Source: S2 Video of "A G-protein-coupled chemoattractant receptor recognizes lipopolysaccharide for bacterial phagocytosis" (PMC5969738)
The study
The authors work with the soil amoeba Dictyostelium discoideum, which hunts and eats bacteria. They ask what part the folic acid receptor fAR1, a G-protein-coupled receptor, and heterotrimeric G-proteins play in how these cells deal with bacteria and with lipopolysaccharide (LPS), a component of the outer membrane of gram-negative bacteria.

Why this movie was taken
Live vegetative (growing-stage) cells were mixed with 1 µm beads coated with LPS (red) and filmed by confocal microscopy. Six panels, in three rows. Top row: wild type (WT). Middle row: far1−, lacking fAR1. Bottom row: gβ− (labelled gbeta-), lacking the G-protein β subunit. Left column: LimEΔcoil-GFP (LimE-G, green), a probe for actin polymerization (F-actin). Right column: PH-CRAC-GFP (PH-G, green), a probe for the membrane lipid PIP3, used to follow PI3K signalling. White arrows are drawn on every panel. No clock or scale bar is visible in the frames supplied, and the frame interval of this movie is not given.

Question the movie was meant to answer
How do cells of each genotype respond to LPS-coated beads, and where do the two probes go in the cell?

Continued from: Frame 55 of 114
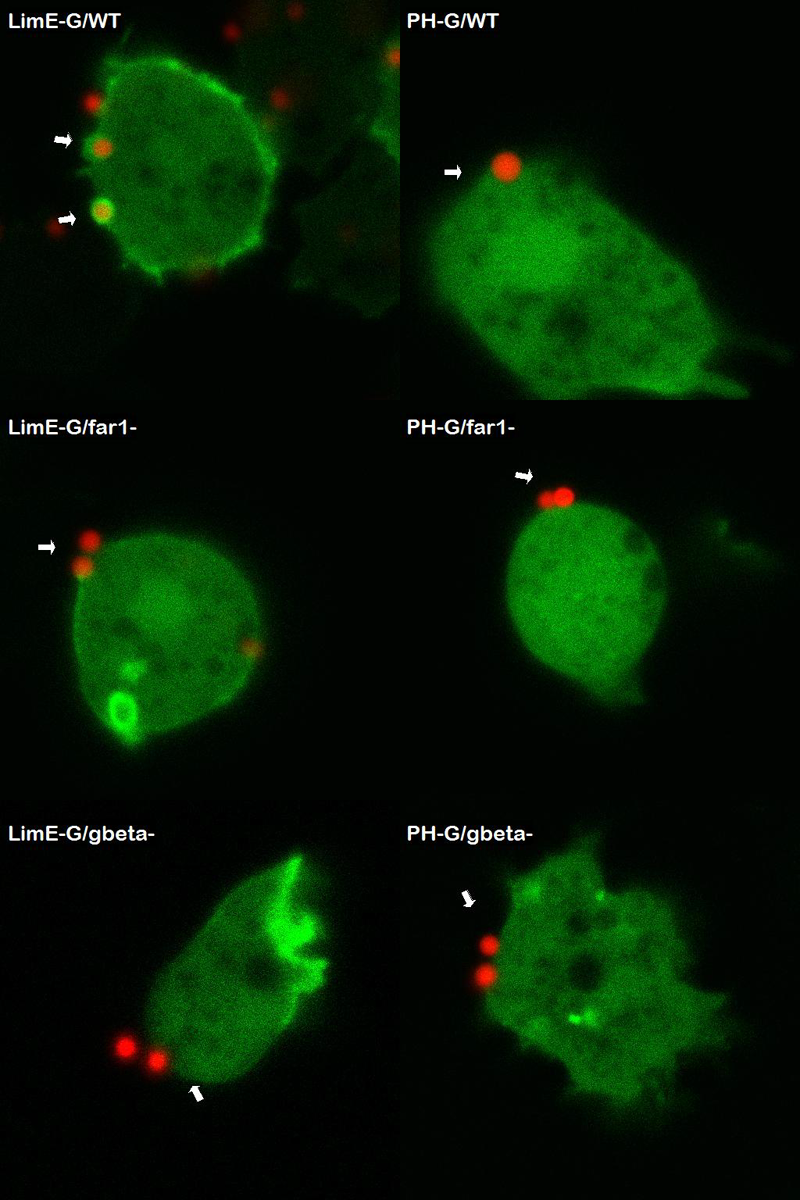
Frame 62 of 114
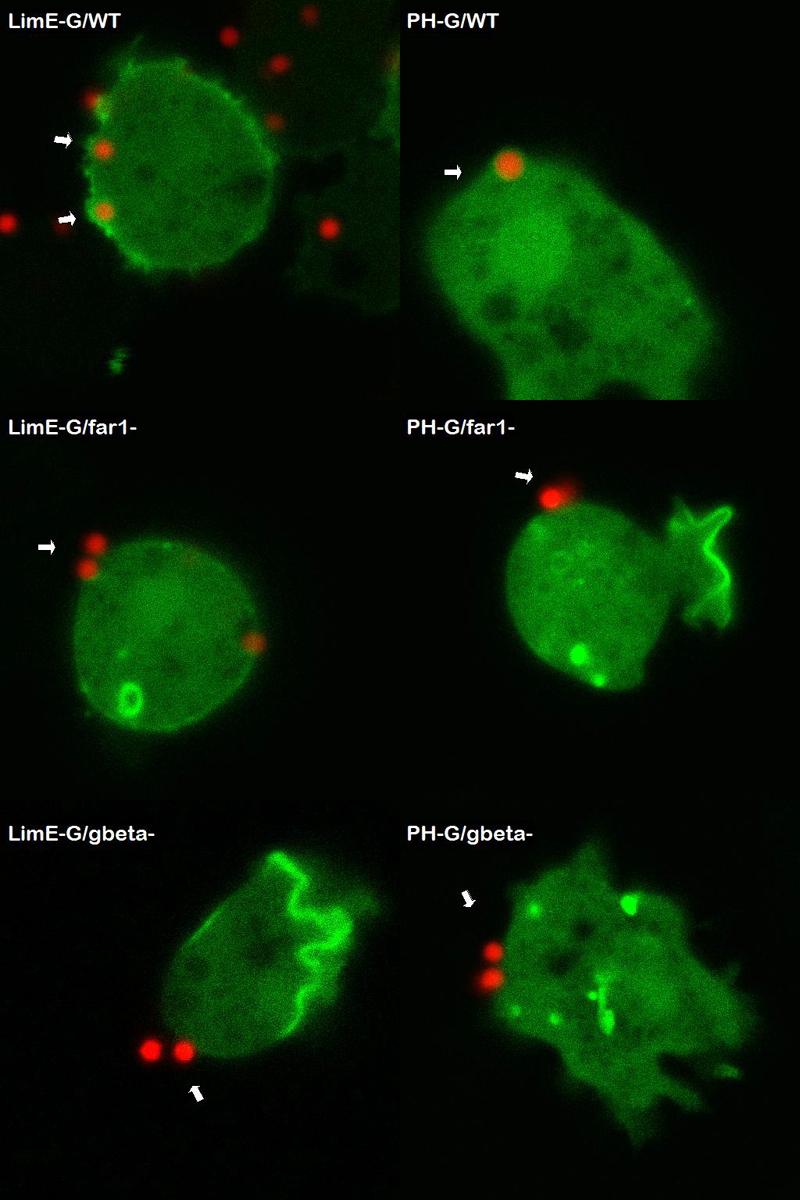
Both mutants keep making PIP3- and F-actin-rich membrane without applying it to their beads. The far1− PH cell raises a PIP3-rich sheet well away from its beads. The sheet first looks detached, then joins the cell body, so it is probably a ruffle reaching in from another plane. PIP3-rich bodies then appear abruptly inside, perhaps new macropinosomes moving into focus. The far1− LimE ring separates from the edge, shrinks slightly and keeps its F-actin, which supports an internalized macropinosome not yet uncoated.

In gβ−, the clumped F-actin opens into a long wavy front and the cell advances, trailing its beads. The PH cell loses one pair of internal PIP3 spots, then gains an elongated body that breaks up, probably a dividing macropinosome.

The wild-type LimE cell loses the lower bead's actin ring, and both arrowed beads lie just inside the edge, as before. This fits a replay, so it is not independent evidence of engulfment. The wild-type PH bead shows at most a faint rim of probe.

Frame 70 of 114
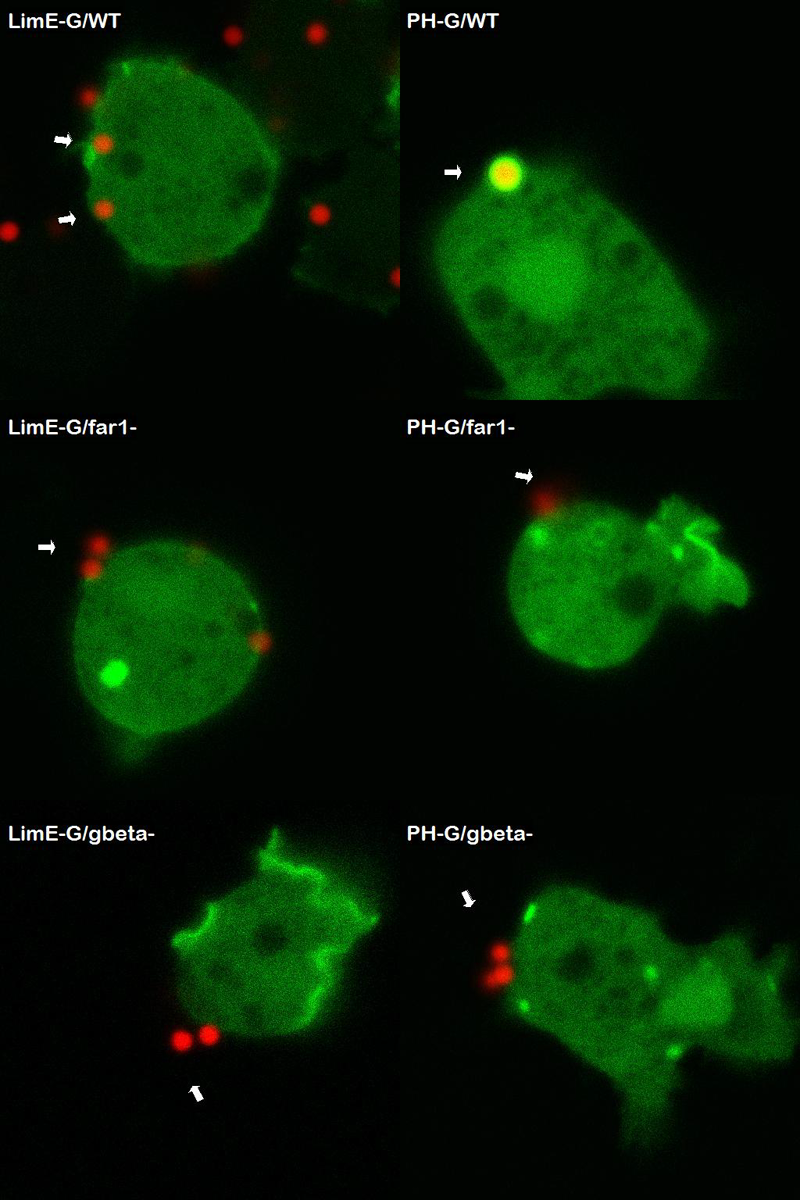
The gβ− PH cell processes its endocytic membrane quickly without touching its beads. The elongated PIP3 body becomes a row of dots and fades, a large body moves inward and disappears, and a PIP3-rich cup on the advancing lobe comes and goes, consistent with macropinosome fission and PIP3 loss. This is the only gβ− panel adding new behaviour: the LimE cell, raising an F-actin arc and trailing its beads, repeats its first pass.

In far1−, a PIP3-ringed vesicle appears just beneath the beads and then shows only as a spot, but contains none of them; it is probably a macropinosome. The beads drift in and out of focus at the same time, so the vesicle may be leaving the plane rather than losing PIP3. The far1− LimE ring vanishes, a small F-actin-rich projection rises nearby, and a compact F-actin body appears later, perhaps another macropinosome entering the focal plane. The third bead, now in focus across this cell's opposite edge, still has no actin around it.

The wild-type cells show their earlier sequences again. PIP3 at the PH bead brightens from a thin ring until signal covers the bead, and the LimE cell keeps both arrowed beads inside with F-actin outside the upper one. Neither counts as a second engulfment.

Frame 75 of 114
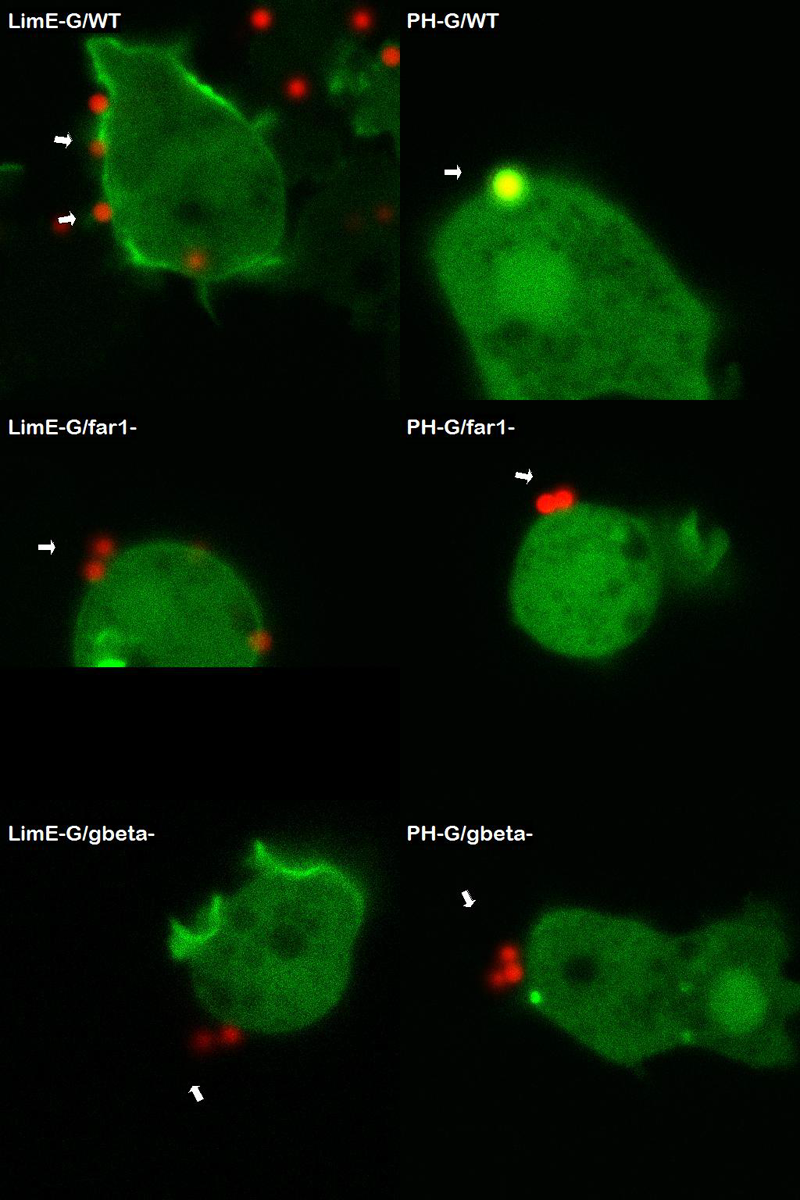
The far1− PH cell shows that its PIP3 is made away from its beads. The bright ruffle and internal patches intensify as the beads blur out of view, then fade as the pair returns in sharp focus, still without PIP3 at the contact. Because the two change in opposition, much of this is the focal plane shifting rather than PIP3 being made and destroyed. The far1− LimE cell's F-actin body dims and a thin loop then appears near its position, perhaps a new macropinosome. The lower part of that panel is missing in the last frame.

The gβ− LimE cell loses its flank actin arc while keeping its front and a cup, both away from its beads. The gβ− PH cell retracts a lobe and loses one edge PIP3 patch; a small spot persists near its beads without surrounding them.

The wild-type PH bead stays PIP3-covered. The wild-type LimE cell's beads jump back to the edge with the whole cell reshaped, another replay rather than expulsion.

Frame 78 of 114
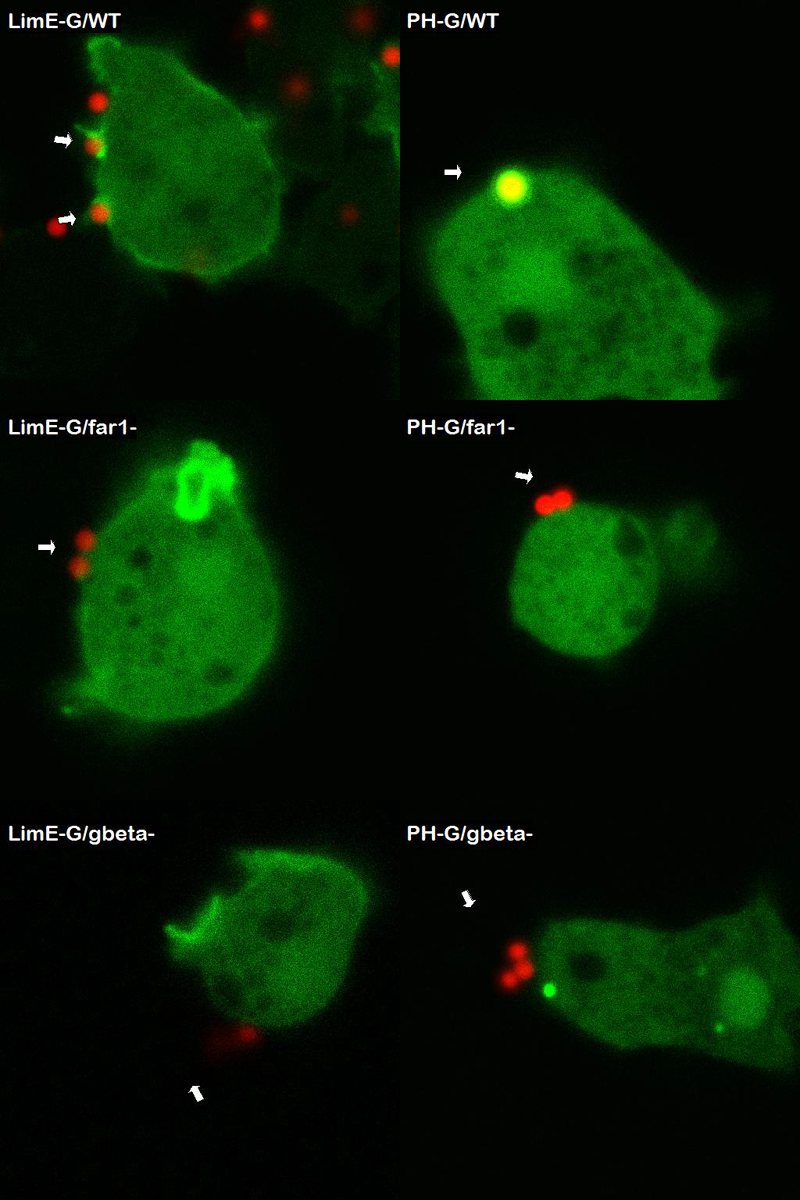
The wild-type LimE cell again polymerizes actin at its bead contacts: F-actin gathers at both arrowed beads, a thin projection rises beside the upper one, and the neighbouring bead stays bare. This matches the earlier cup initiation, so it is a replay. The wild-type PH cell keeps PIP3 over its bead at the edge.

The far1− LimE cell reappears abruptly with a different shape and its opening F-actin cap and loop, so this is probably another restart rather than a burst of cup formation. Its loop compacts while a separate F-actin spot at the opposite end dims and vanishes, perhaps actin disassembling on a macropinosome. Neither involves its beads. The far1− PH ruffle fades, possibly by leaving focus.

The gβ− LimE cell flattens its front actin and opens its small cup, away from its beads. The gβ− PH cell draws back slightly and its beads follow, suggesting adhesion without uptake. Its nearby PIP3 spot moves with the cell edge and does not enclose a bead.

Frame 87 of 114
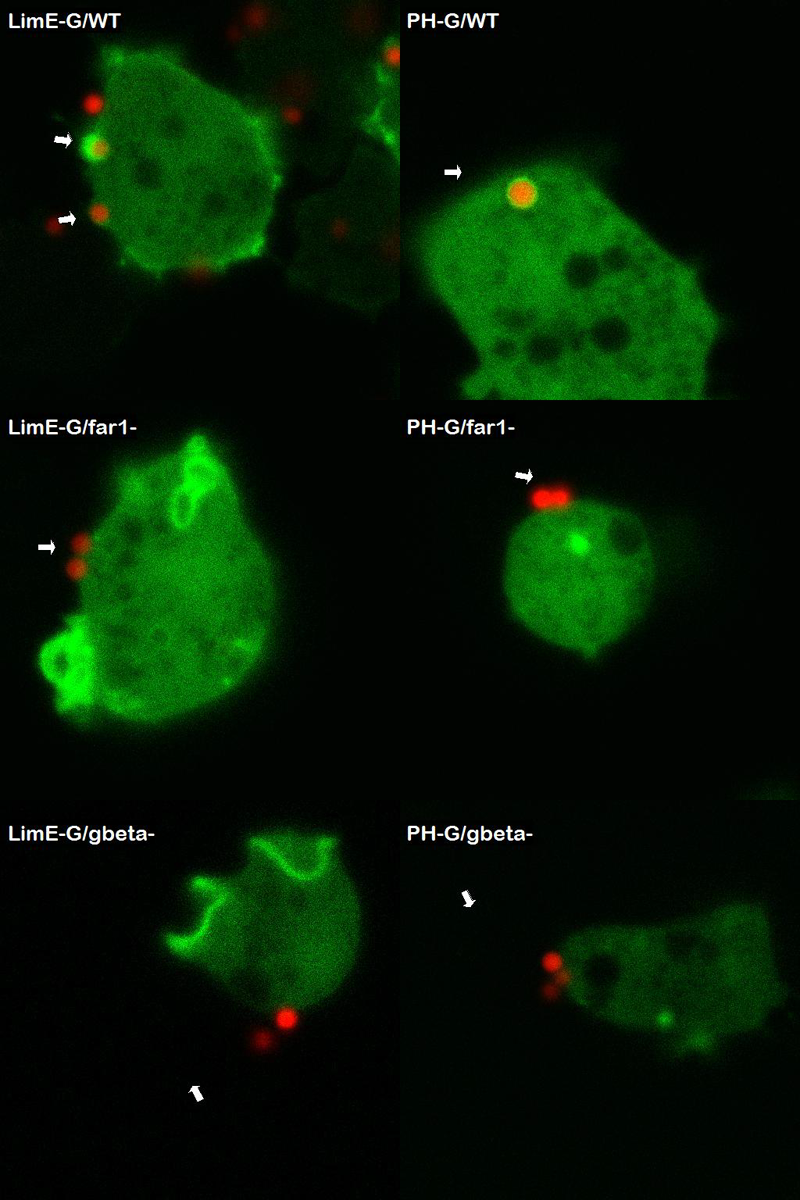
The far1− LimE cell shifts actin assembly from one macropinocytic site to another, still bypassing its beads. Its old cap and loop thin and dim while F-actin at the far end of the bead-bearing flank extends as a sheet, curls into a hook and nearly closes into a ring, probably a cup. A smaller patch on the opposite flank rises and fades. This order matches the first pass, confirming the restart.

The wild-type LimE cell rings its upper bead, then keeps actin mainly on the outer side. The wild-type PH bead moves slightly inward as PIP3 weakens to a ring, and the gβ− LimE cell sinks its second cup away from its beads. All three also repeat earlier sequences.

The gβ− PH cell pulls back and narrows, and its bead cluster follows, strengthening the case for adhesion without uptake. Several small PIP3 spots appear along its edge, then mostly fade; none encloses a bead. A PIP3 spot flickers, then brightens inside the far1− PH cell, perhaps a macropinosome entering focus.

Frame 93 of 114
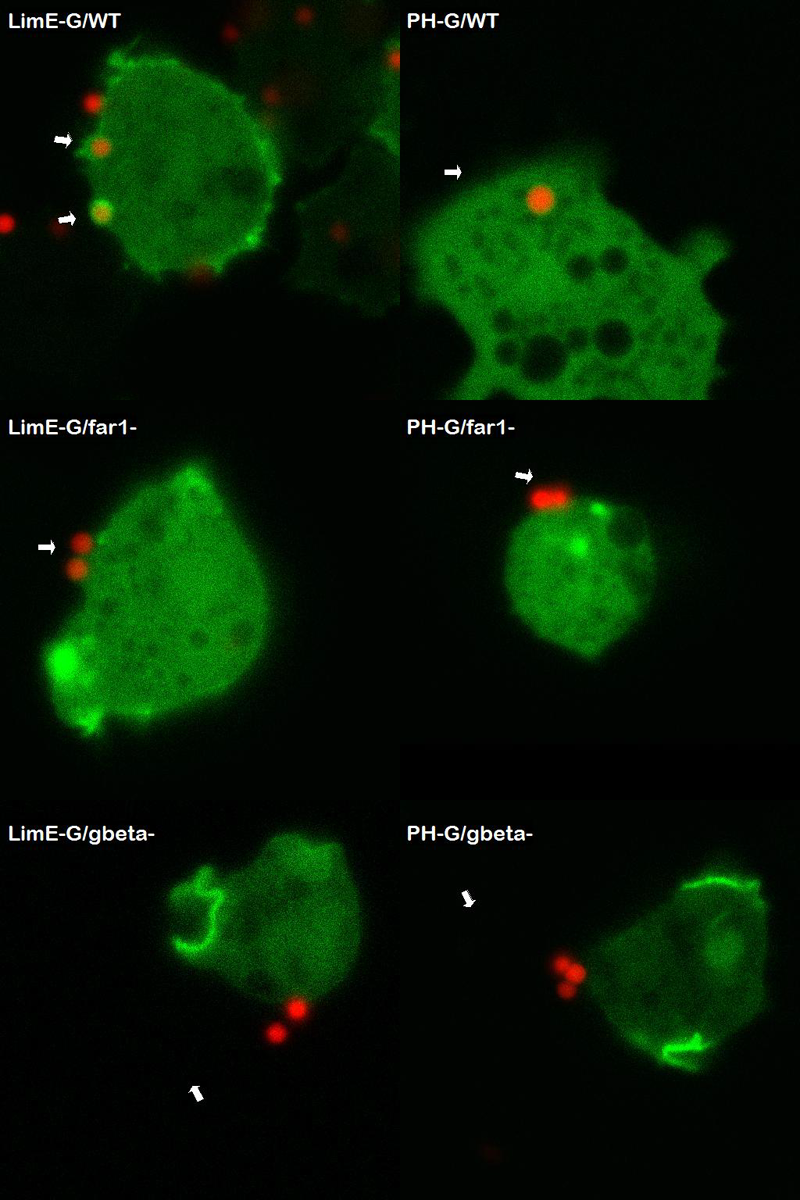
The far1− PH cell holds many PIP3-rich bodies, probably macropinosomes, at a different level from its beads. Its section jumps from nearly patch-free with beads, to one crowded with bright bodies and no beads, then back, too abruptly for PIP3 turnover. Sudden gains and losses of PIP3 bodies in this cell can therefore be focal changes; where it is in view, the bead contact still carries no PIP3.

The gβ− PH cell abruptly appears broader, perhaps also partly through focus. It then extends a PIP3-rich arc along its leading edge and folds another on its flank, probably macropinocytic ruffles, while the beads stay at its PIP3-poor trailing tip.

The wild-type PH bead loses its remaining PIP3 rim and moves slightly deeper, and the wild-type LimE cell rings its lower bead with actin. The far1− LimE ring compacts as its other loop vanishes, while the gβ− LimE cell loses one cup. These four again replay earlier events.

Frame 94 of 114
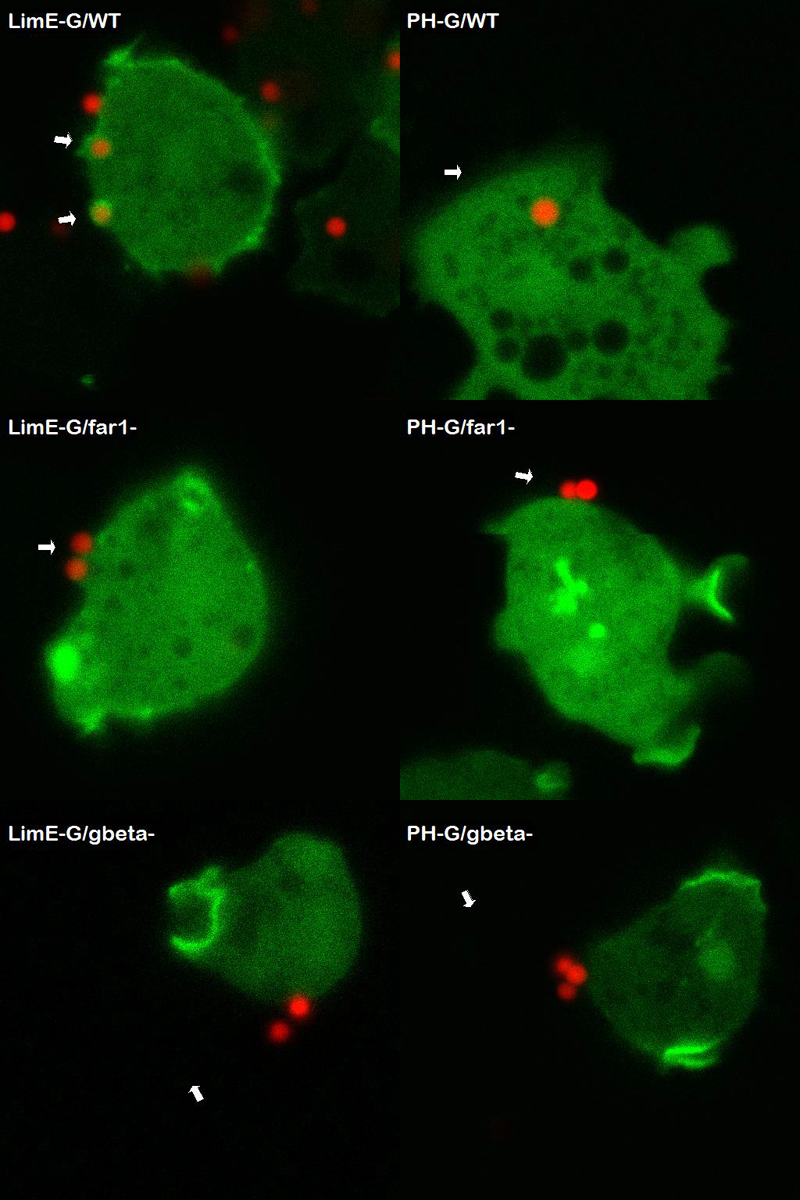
The far1− PH cell has most likely restarted its sequence rather than reacted to its beads. In a single frame a rounded cell with two PIP3 spots becomes a broad one with PIP3-rich curved protrusions and a branched internal cluster, and a neighbour appears beside it, matching the opening of this panel. The restart again shows a cell able to make PIP3 on probable macropinocytic cups and vesicles while the membrane at its bead pair carries none.

Elsewhere change is small. The gβ− PH cell's flank fold flattens into two closely apposed PIP3-rich lines, perhaps a ruffle folding back on itself, and its leading arc becomes wavier; its beads stay at the PIP3-poor tip. The gβ− LimE cell keeps its actin-lined cup open, away from its beads. In the replayed wild-type sequences, F-actin around the lower bead weakens, and the PH bead moves slightly deeper without PIP3, as expected after uptake.

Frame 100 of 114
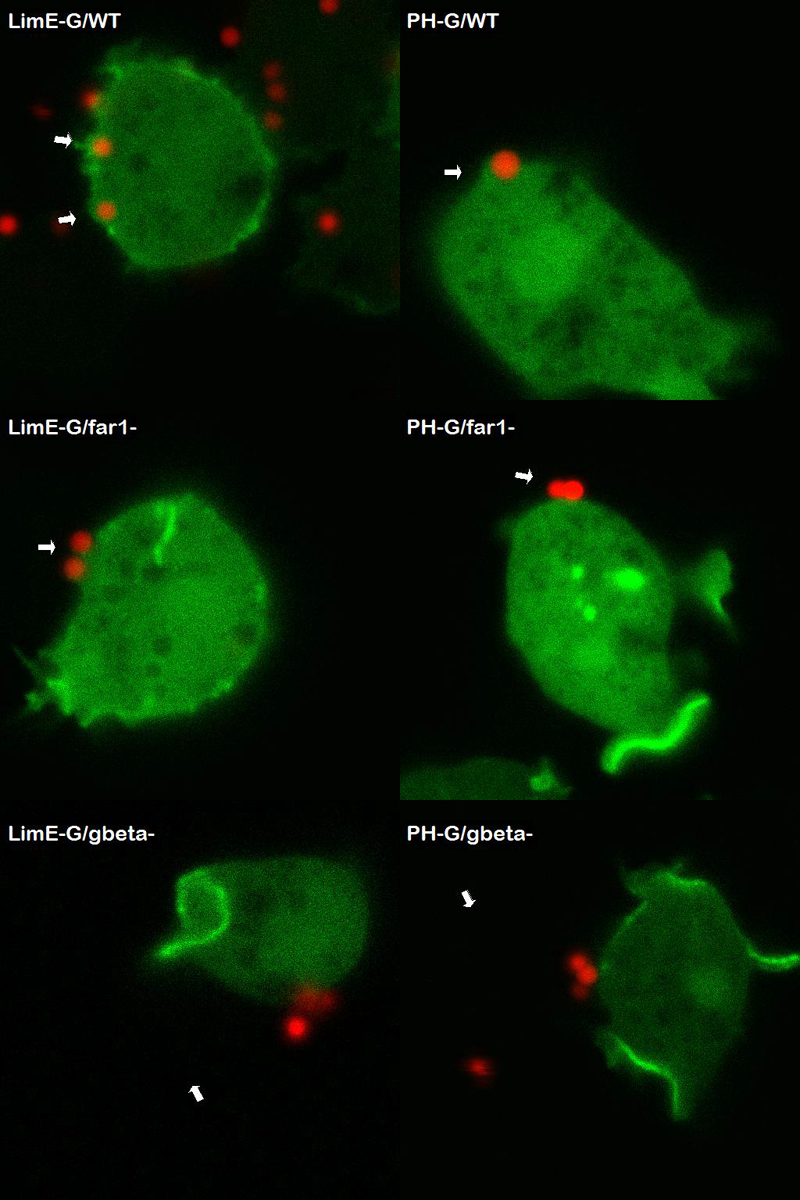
The gβ− PH cell, the one panel that still looks new, swaps one set of PIP3-rich ruffles for another without involving its beads. Its flank fold shrinks to small spots and fades, probably as the fold collapses or is internalized. Inside the cell, a thin PIP3-bearing line extends from behind the leading arc toward the large body that is probably the nucleus, then fades, perhaps an infolded cup wall or a tubular endosome. A new PIP3-rich sheet then grows from the same flank and a thin one from the opposite side. PIP3 later extends along the edge toward the bead cluster, but no ring forms around it.

The other mutant cells repeat earlier behaviour. The gβ− LimE cell curls its cup into an F-actin ring with a trailing tail. In far1−, the LimE cell's upper ring condenses, then gives way to an F-actin strand running inward, perhaps an infolded or collapsed cup wall, and the PH cell extends its bright PIP3 sheet as its internal cluster breaks up. No far1− bead gains either probe.

The wild-type PH bead's jump to the edge is another restart; the wild-type LimE cell's lower bead loses its F-actin coat, as before.

